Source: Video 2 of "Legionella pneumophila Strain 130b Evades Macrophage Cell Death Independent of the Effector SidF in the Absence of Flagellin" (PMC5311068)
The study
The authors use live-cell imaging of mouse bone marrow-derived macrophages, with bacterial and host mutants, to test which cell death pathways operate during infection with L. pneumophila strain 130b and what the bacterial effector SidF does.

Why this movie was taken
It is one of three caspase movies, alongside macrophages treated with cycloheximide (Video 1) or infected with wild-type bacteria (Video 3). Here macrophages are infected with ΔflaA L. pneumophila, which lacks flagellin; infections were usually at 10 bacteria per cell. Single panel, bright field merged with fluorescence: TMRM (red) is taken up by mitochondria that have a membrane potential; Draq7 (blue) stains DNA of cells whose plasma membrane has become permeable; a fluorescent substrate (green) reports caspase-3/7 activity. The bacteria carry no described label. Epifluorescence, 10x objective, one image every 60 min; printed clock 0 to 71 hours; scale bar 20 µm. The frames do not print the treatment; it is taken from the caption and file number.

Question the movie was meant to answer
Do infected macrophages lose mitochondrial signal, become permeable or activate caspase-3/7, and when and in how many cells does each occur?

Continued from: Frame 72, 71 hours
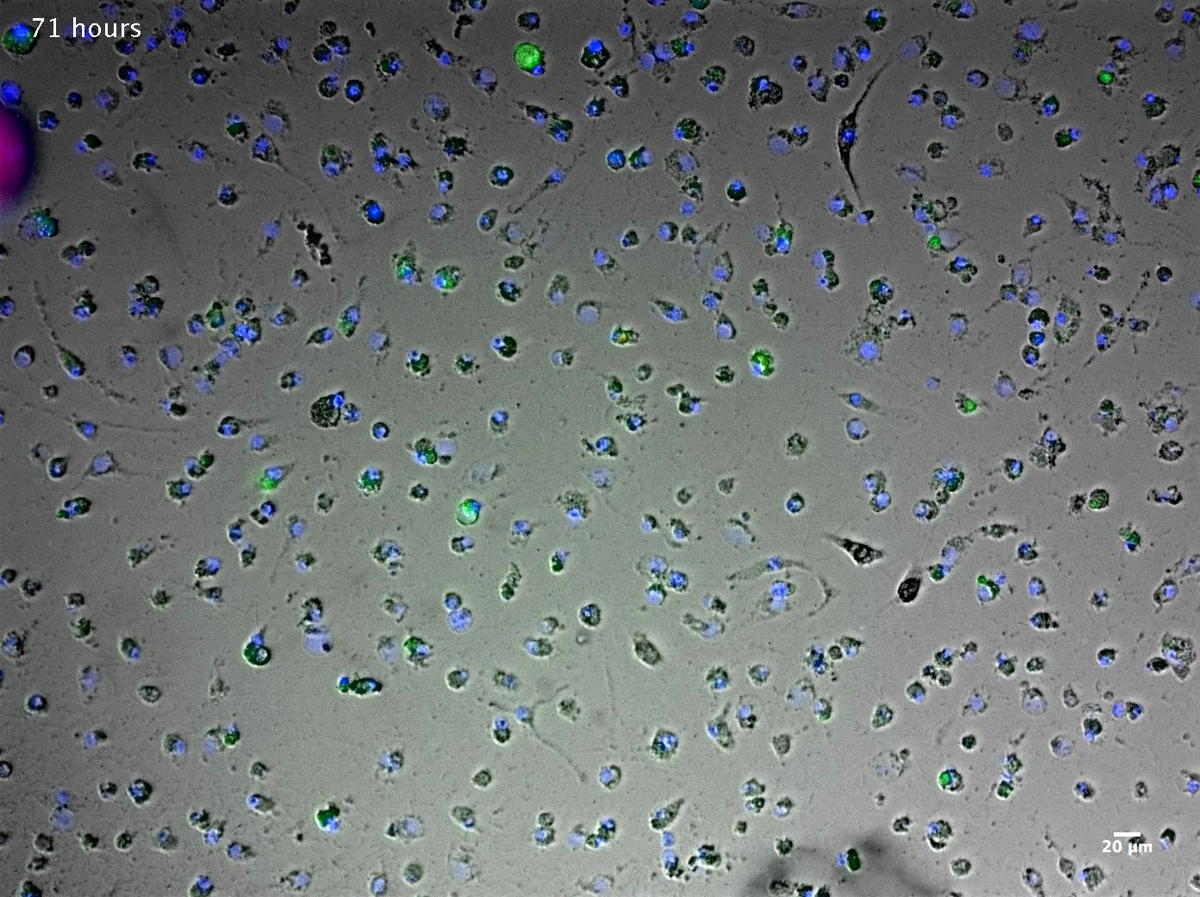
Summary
Macrophages infected with flagellin-deficient *Legionella* stay mostly spread and motile through 3 hours, then die asynchronously by two routes. In one, an attached, unblebbed macrophage becomes a pale ghost with a compact Draq7-marked nucleus within an hour, usually without earlier caspase-3/7 signal. This lysis-like death predominates at first: of 58 Draq7 entries followed to 20 hours, 38 lacked a clear caspase phase. In the other, a macrophage contracts and blebs, loses TMRM around the time executioner caspases become detectable, often balloons, then admits Draq7 as reporter signal fades, consistent with secondary necrosis. This apoptotic route starts at 4 to 6 hours and predominates after about 22, when roughly two-thirds of entries follow caspase signal. Caspase-positive cells rise from about 10 at 13 hours to 30 at 20 and 40 to 50 by 23; Draq7-marked bodies rise from about 30 to 100 and then 155 at 26. Corpses dominate by 44 hours, and only a few spread macrophages remain at 71. In other work caspase-11 senses *Legionella* without flagellin (PMC4829591), and infected dendritic cells split between early pyroptosis and later apoptosis (PMC12239575); either could inspire an explanation here, but neither pathway was tested.

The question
Partly answered. Infected macrophages do become permeable and do activate caspase-3/7, both within hours, but they are not simply sequential steps: early permeability mostly comes without detected caspase activity, later permeability mostly after it. The reporter was sensitive enough, since under cycloheximide 43 of 52 followed entries by 20 hours showed signal. Wild-type infection shows even more caspase-negative early entries (about 75 of 101) and about 43 Draq7 bodies at 8 hours against 14 here, although its field is more crowded; that fits flagellin sensing without proving it. Hourly sampling could still miss very brief caspase activity. Mitochondrial loss is convincing only in followed cells (31 to 35, 47 to 49 and 60 to 65 hours), because overall TMRM and background intensity changed at the same hours in the companion movies. Causation is unanswered: bacteria are invisible and no uninfected control is available, so culture-related death cannot be excluded.

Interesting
1. One population splits between lysis-like and apoptotic death, and the balance shifts with time. I am confident of the two appearances, not of their mechanisms. Fluorescent bacteria, imaging every few minutes, and macrophages lacking caspase-1/11, gasdermin D or Bax/Bak would show whether infected and bystander cells take different routes.

2. Contracting macrophages often brighten with TMRM before collapsing (31 to 35 hours), and the delay from caspase activation to Draq7 entry is typically about two hours but reaches nine to twelve in some cells. Contraction probably crowds polarised mitochondria, and membrane rupture may be a separately controlled step, with GSDME or NINJ1 as speculative candidates. Confocal imaging with a volume dye, in knockout macrophages, would test both.

3. Living, reshaping macrophages carry corpses (44 to 71 hours). A spindle cell draws an attached Draq7 corpse into its outline at 60 to 62 hours, and another holds a substrate-positive sphere beside its unlabelled nucleus. Confidence is good for carriage, moderate for uptake and low for passing bacteria between cells. Confocal z-stacks, pH-sensitive corpse dyes and fluorescent bacteria, with efferocytosis blocked, would distinguish attachment, uptake and spread.

